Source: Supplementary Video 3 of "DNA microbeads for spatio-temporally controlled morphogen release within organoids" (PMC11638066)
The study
The authors make cell-sized DNA hydrogel beads, microinject them into retinal organoids grown from medaka fish (Oryzias latipes) embryonic cells, and use light to release a cargo inside the tissue. The cargo here is a surrogate Wnt protein; Wnt agonists are used in organoid culture to induce retinal pigmented epithelium (RPE).

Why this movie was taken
It follows one live organoid with a deposit of Wnt-carrying beads injected near its edge at day 1 of culture; UV light was used to release the Wnt-surrogate, by the methods 2 h after injection. The organoid was kept in differentiation medium throughout, which limits RPE formation and growth, so that positions are easier to compare. Grey is transmitted light, in which pigment looks dark; yellow is the Cy3-labelled DNA of the beads. It is probably epifluorescence, as in the matching figure. The printed clock runs from 0 to 58 h, about 2 h per frame; what 0 h marks is not stated. Scale bar probably 100 µm, as in that figure.

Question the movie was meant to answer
Where are the beads over time, does pigment form, and if so when and where relative to them?

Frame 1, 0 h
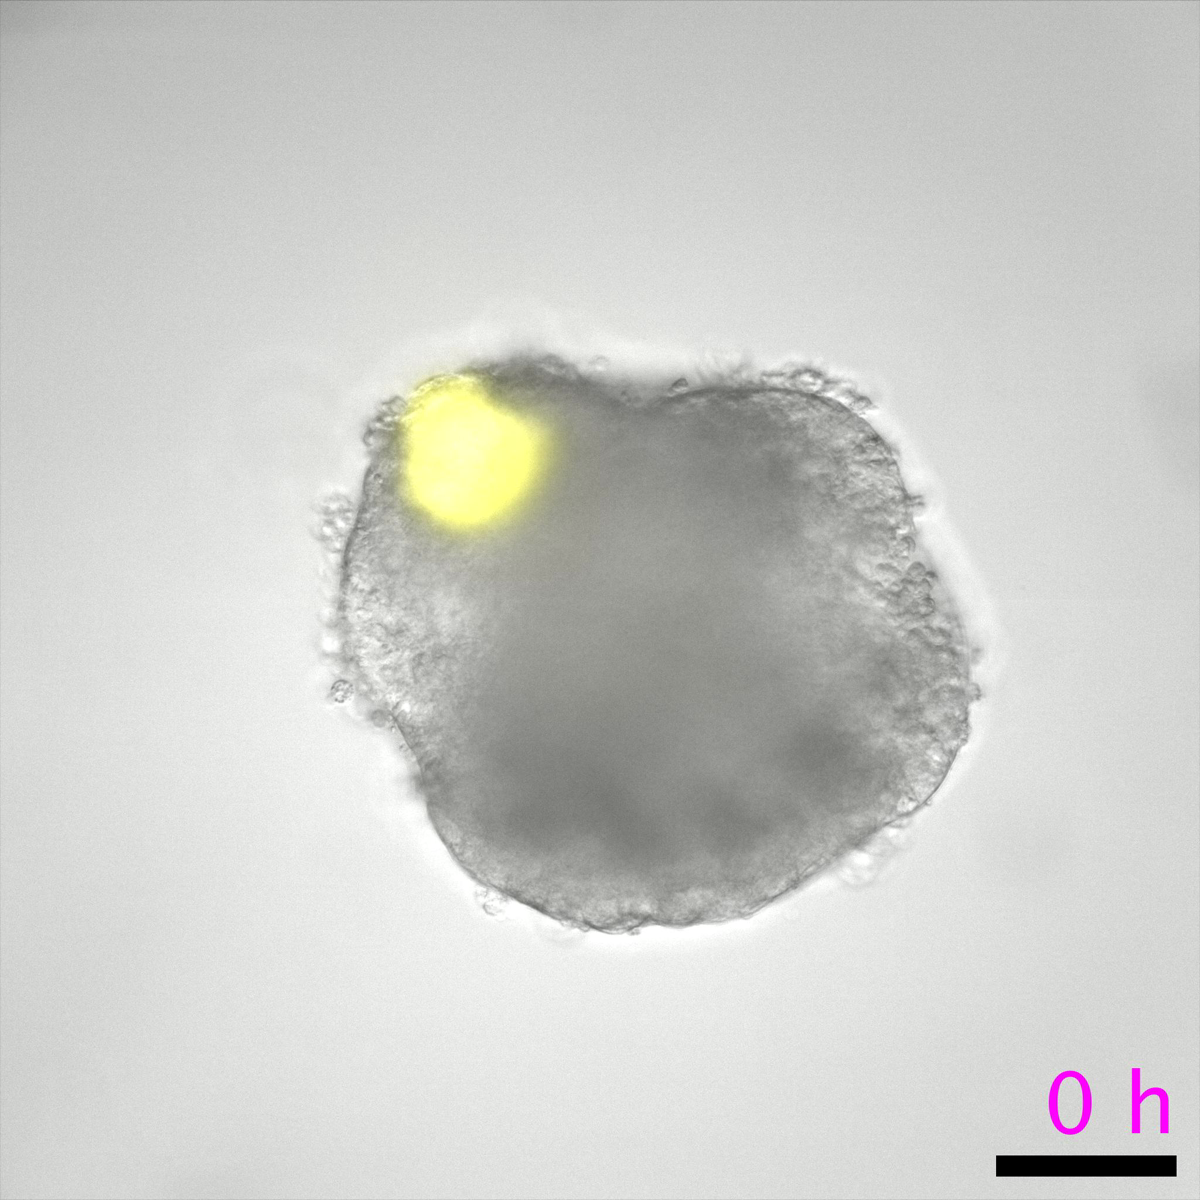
The organoid is a ball of medaka embryonic cells that have probably taken on retinal fate, about 350 µm across if the bar is 100 µm. In vertebrate eye development, optic vesicle progenitors can become either neural retina or RPE, and Wnt/β-catenin signalling favours RPE. In fish the melanin-synthesis programme depends mainly on Otx factors; zebrafish lacking Mitf still pigment their RPE (PMC3489725). In earlier medaka retinal organoids, a drug that activates this pathway from day 1 raised Otx2 at the expense of the retinal factor Rx2 by day 2 and gave pigment by day 4 in all 13 treated organoids, whereas none of 88 examined in standard culture at days 3–4 pigmented significantly (PMC8275126). Pigment is therefore a late readout, probably a day or more behind the fate decision. The experiment asks whether a local Wnt source can bias that choice in nearby cells.

At this point the tissue is a compact mass with a smooth, sharply bounded margin over much of its surface, consistent with an epithelial rim, while rounded cells cling to the outside, probably shed or never incorporated. The beads form one compact deposit, roughly 80 µm wide, lodged just inside one edge. Cy3 marks their DNA scaffold, so it locates the source but shows neither whether Wnt has been released nor how far it has spread. No cells are recognisably pigmented: the blurred darker patches are more likely thick, light-scattering tissue than melanin, and the deposit itself passes more light than the tissue around it, so no dark pigment lies over it.

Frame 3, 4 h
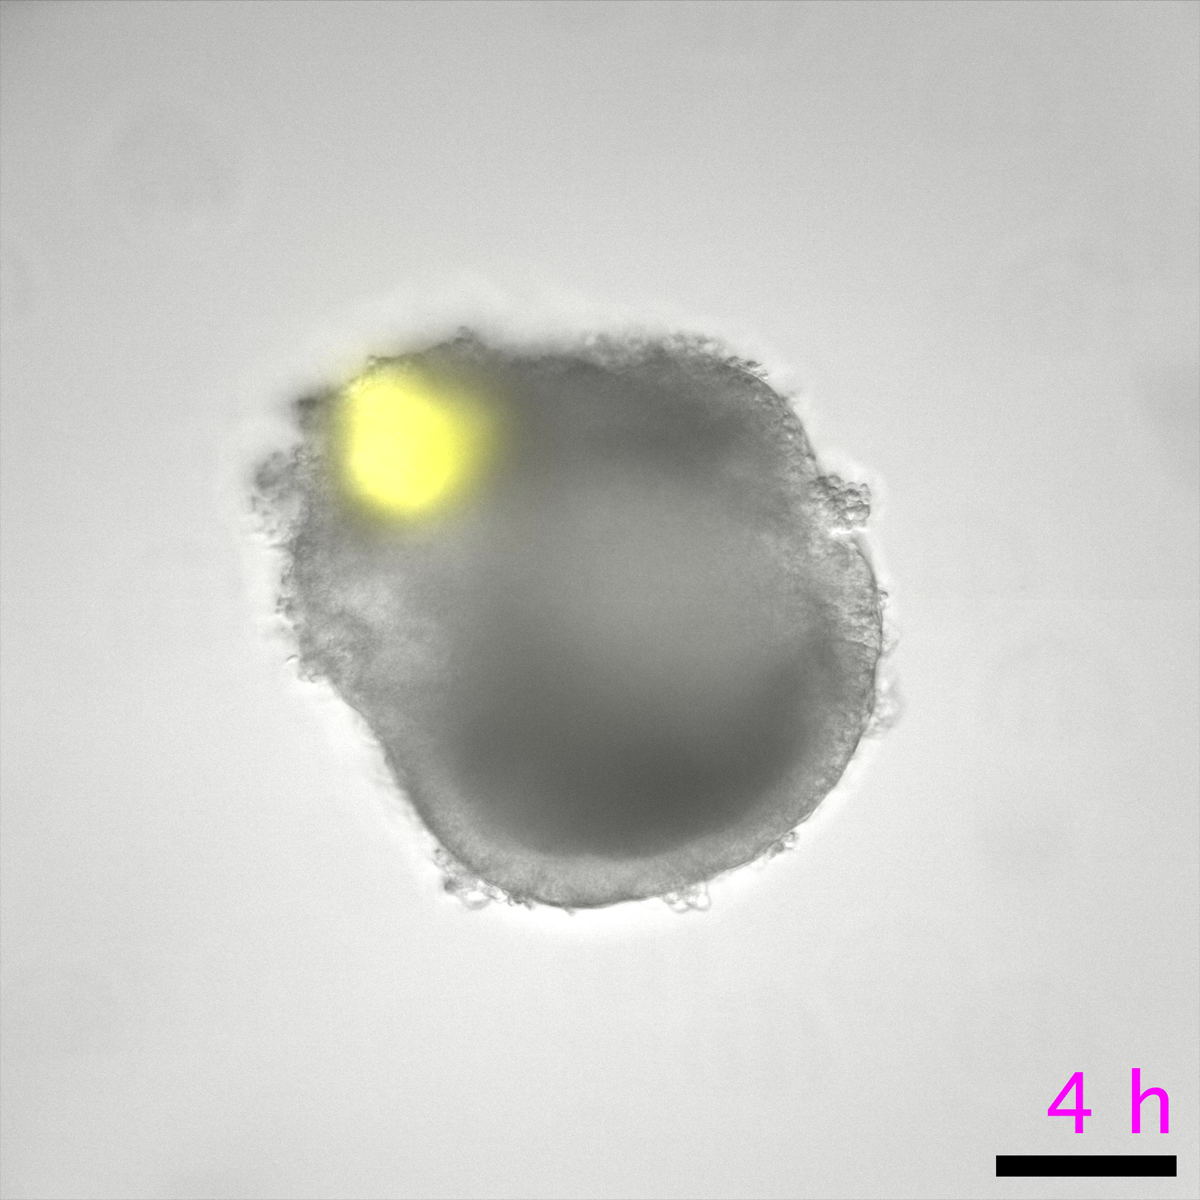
The organoid's surface is smoothing and its outer layer is becoming more orderly, most clearly opposite the beads. There the angular margin has become a smooth arc, with a paler rim roughly 25–35 µm thick around a darker interior. The dent beside the beads has also largely flattened. Cells probably tighten their adhesions and align as a neuroepithelium while cortical tension smooths the surface, though a small roll or focus shift could also make the rim clearer. The overall proportions have barely changed, so this is local smoothing more than rounding of the whole. Loose cells remain outside, some gathered in a clump at a notch in the margin.

The dark crescent inside the rim was already present at 2 h and has since become more even. It is diffuse, without discrete dark cells, and far from the beads. Its appearance within 2 h, before any Wnt-driven melanin is likely, also suggests thicker or denser tissue rather than pigment.

The bead deposit moves with the whole organoid and keeps its place near the edge, so the tissue is holding it as a compact, local source. No pigment is recognisable, which is expected this early even if Wnt signalling has begun.

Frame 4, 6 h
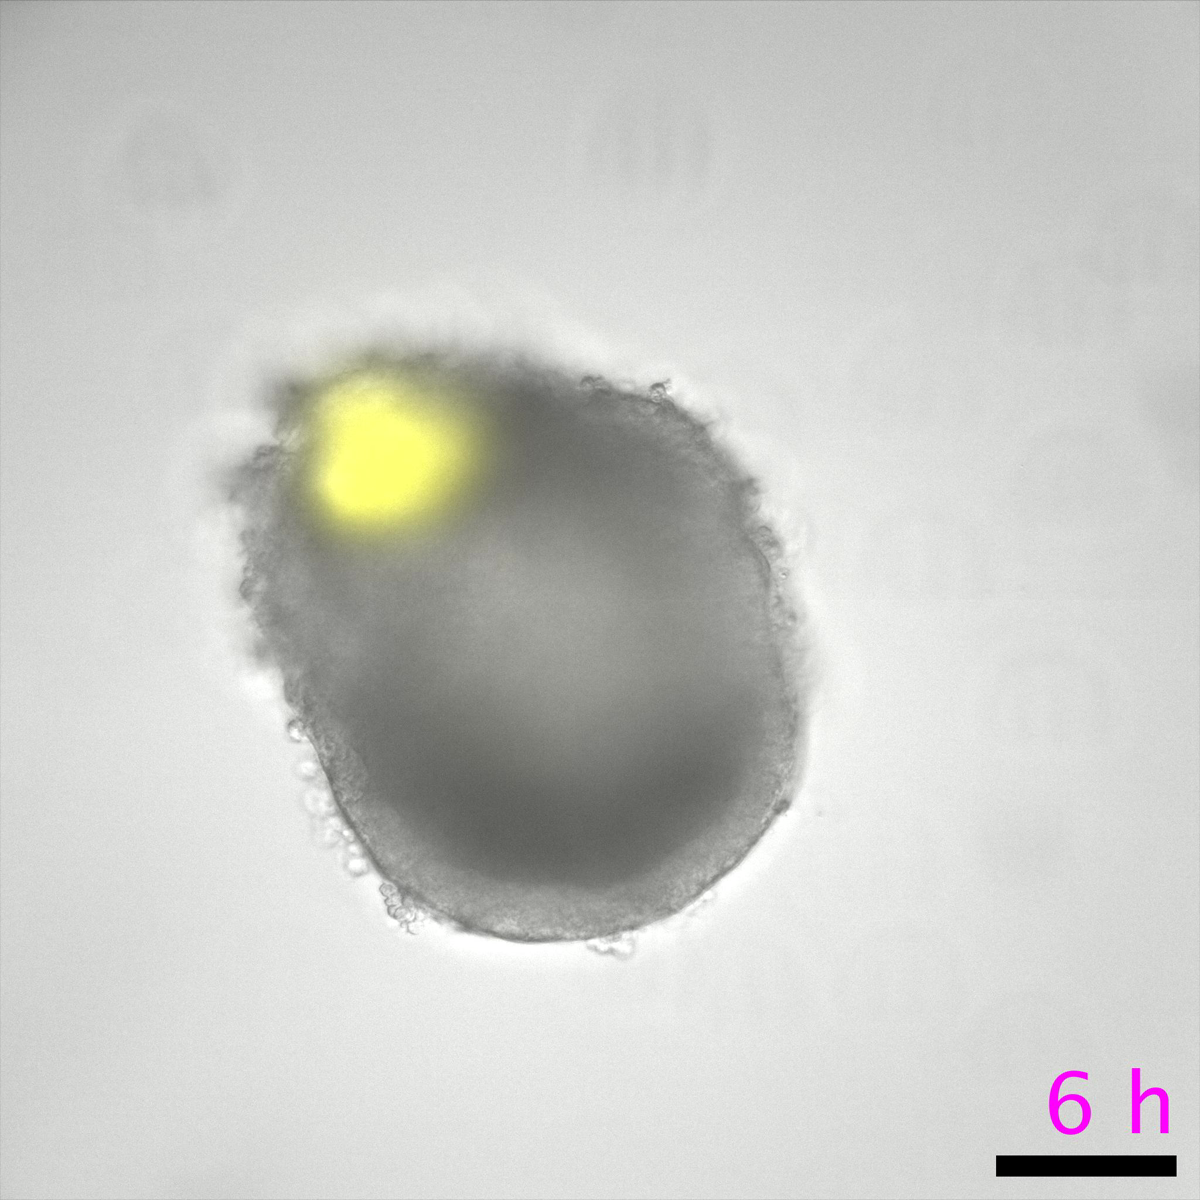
The organoid draws in sideways and becomes a smoother, slightly longer ovoid. Its width falls from about 355 to 330 µm while its height grows by roughly 10–15 µm, so its outline is becoming more elongated, not rounder, and its visible area falls only about 4%. The notch on the flank facing away from the beads is no longer visible, nor is its large cell clump, and the hollow below the bead-bearing shoulder is shallower. Cell adhesion probably contributes to the smoothing, but surface tension alone would round the tissue. A roll or tilt is therefore a strong alternative: the bead-side margin has blurred and different loose cells are in view, so the clump may simply have turned out of sight.

The bead deposit stays in the same shoulder, near the edge. Its broader, softer Cy3 outline fits that defocus better than bead dispersal, and it says nothing about Wnt spread. The dark crescent opposite remains diffuse, still without discrete pigmented cells, so there is no sign yet of RPE differentiation.

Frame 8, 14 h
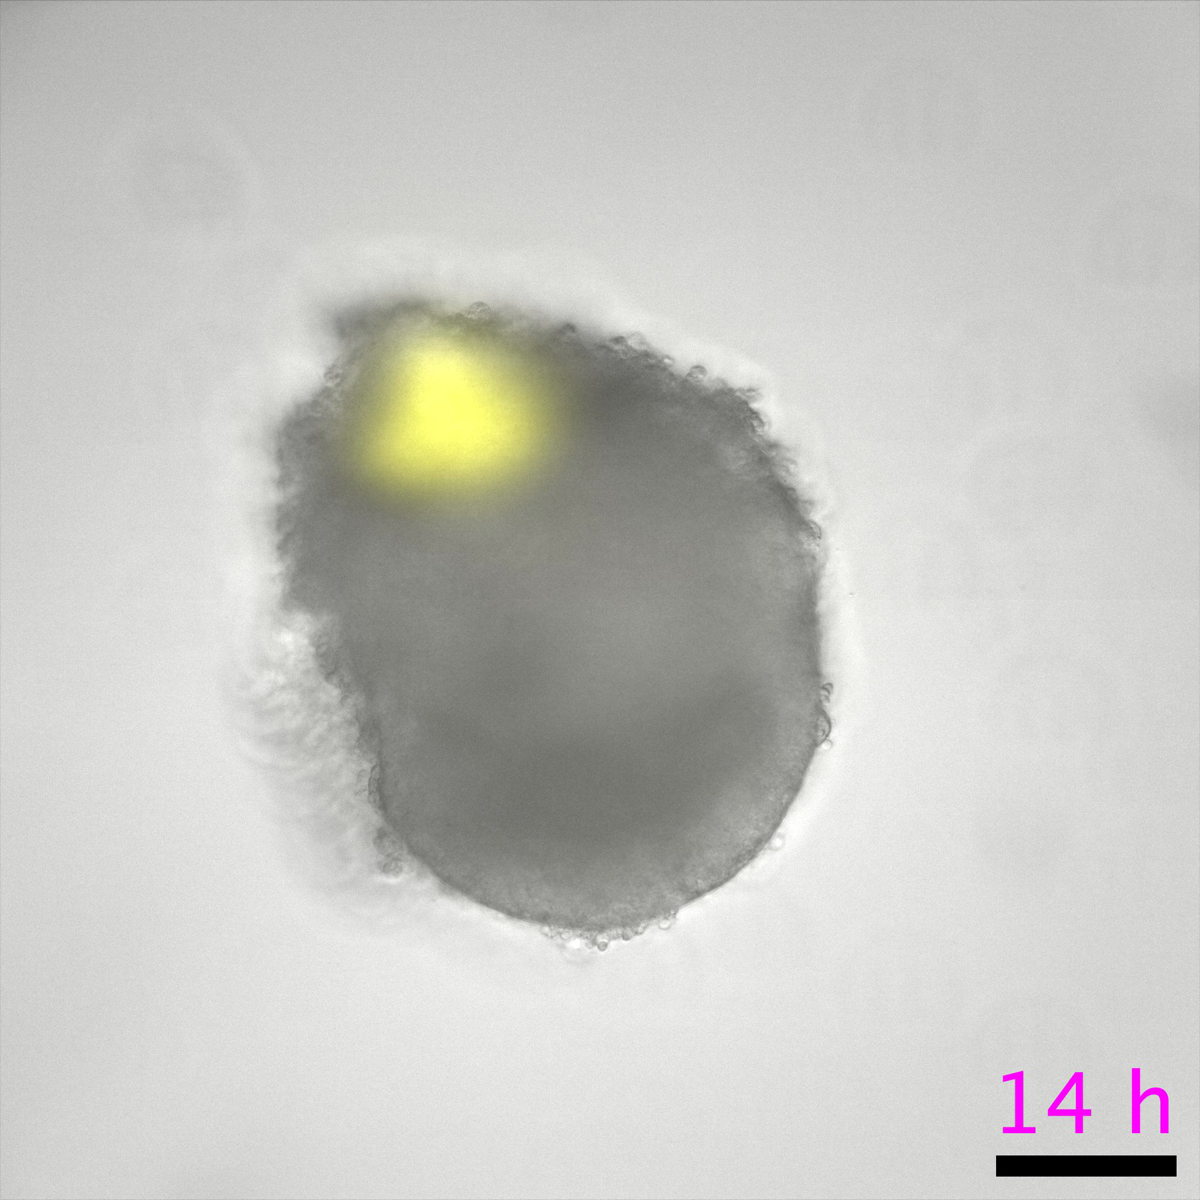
The organoid is still holding the bead source in place while its outline lengthens slightly and its smoothing stalls. From 6 to 14 h its visible area grows by about 6%, through growth, flattening or a turn that shows a broader face. The outer layer stays smooth mainly at the pole opposite the beads. The flank beyond the beads has become rougher with small rounded cells, and the hollow below the bead-bearing shoulder is sharper again, so the earlier smoothing was probably partly a matter of orientation. From 10 h a blurred mass, probably loose cells or debris, lies against that hollow. Cells may be shed from weakly integrated regions, or a slow roll may be bringing them into view.

The dark crescent has faded gradually into a more even interior. Established melanin would not normally clear this way, which supports reading it as light scattering through thick tissue, changed by cell rearrangement or tilt.

The bead deposit has turned slightly with its shoulder. Its Cy3 core is smaller with a softer fringe, but the total signal in and around it is unchanged, so this is defocus or depth, not bleaching or loss of beads. Tissue around it is only mildly and diffusely shaded, with no pigmented cells recognisable, so any Wnt response has yet to reach visible melanin.

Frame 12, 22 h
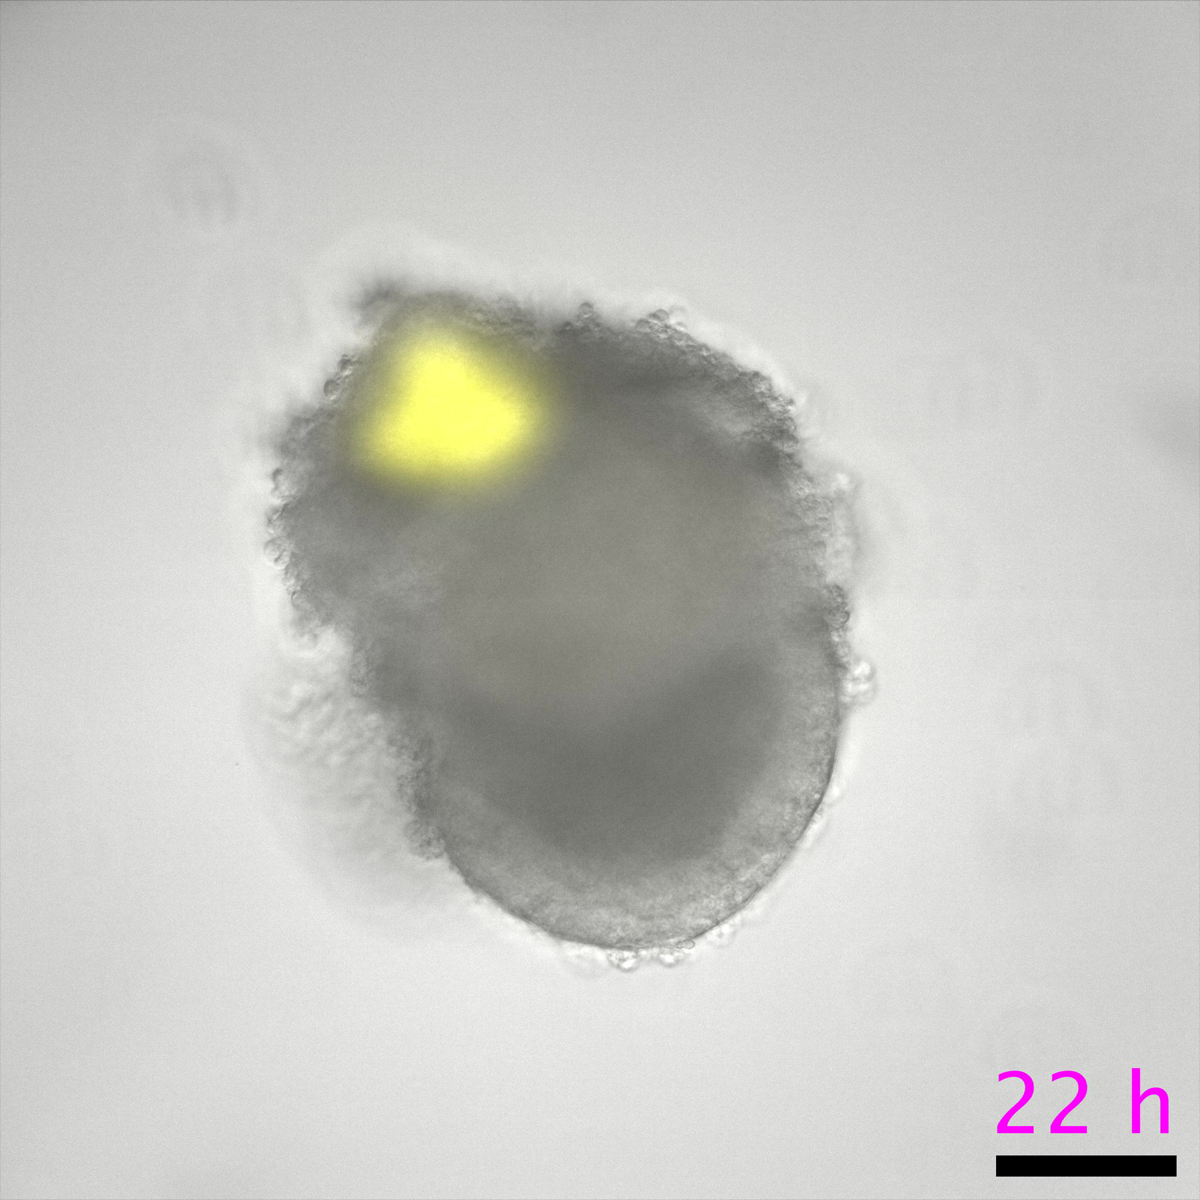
The organoid now shows two visibly different regions: a smooth dome opposite the beads and a rougher, bead-bearing part. Over the dome, the outer layer has become a distinct pale band, about 45 µm thick at the pole, with a sharp outer edge. This probably reflects progenitors elongating and packing into a neuroepithelium; medaka organoids form such a peripheral layer by day 2 when given Matrigel (PMC8275126). The flanks draw in where the two regions meet, and rounded cells become more prominent on the rough part, especially beyond the beads. Local epithelial bending or poor cell integration could explain this, though part may be tilt.

The dark crescent beneath the band has become better defined again as focus on the dome improved, so its earlier fading was not a lasting change. It remains diffuse and far from the Wnt source, which still favours dense tissue over melanin.

The beads stay compact in their shoulder, and their Cy3 edge alternately sharpens and softens as focus varies. A very faint Cy3-channel tint in the interior is slightly stronger than at 14 h and falls off with distance from the beads. It could be scattered light, autofluorescence or a little freed DNA, and cannot be read as Wnt spread. No pigmented cells are recognisable.

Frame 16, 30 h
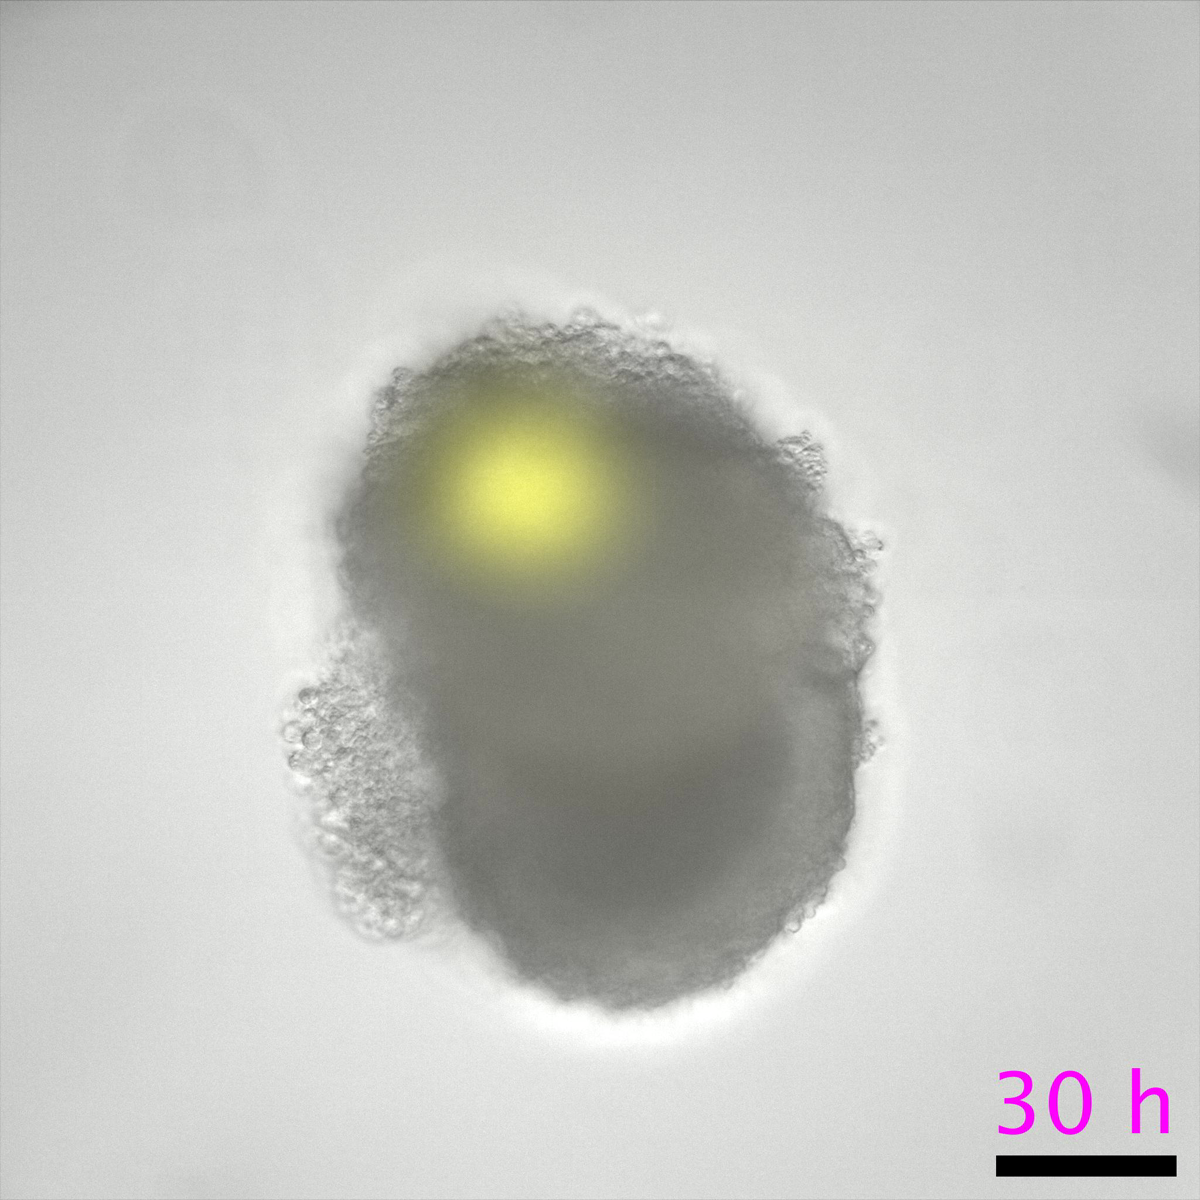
The organoid turns, mostly in one step between 24 and 26 h, and its bead-bearing end now presents a more rounded outline. Its long axis swings by roughly 10–15°, which narrows its side-to-side width, but the body itself stays about 390 µm long and 290 µm wide, so it is not elongating. The shoulder overhangs the flank less. Some folding of the shoulder into the main mass is possible, but the suddenness of the change favours a roll or tilt.

The beads now lie farther from the visible margin, roughly 90 µm instead of 60 µm to their centre, so the shoulder has tilted or tissue is closing around them. Cy3 is broad and dim at 26 and 30 h but tighter at 28 h; this follows focus, so it indicates neither bead dispersal nor loss.

The mass beside the hollow, blurred earlier, now resolves into a cluster of rounded cells, which supports loose or shed cells over debris. The pale band at the opposite pole has blurred at 26 and 30 h but its edge is sharp again along one side at 28 h, so it need not have been lost. The dark crescent is still diffuse. Tissue on the marginal side of the beads is slightly shaded at 30 h, no more than thick tissue would give, and no pigmented cells are recognisable.

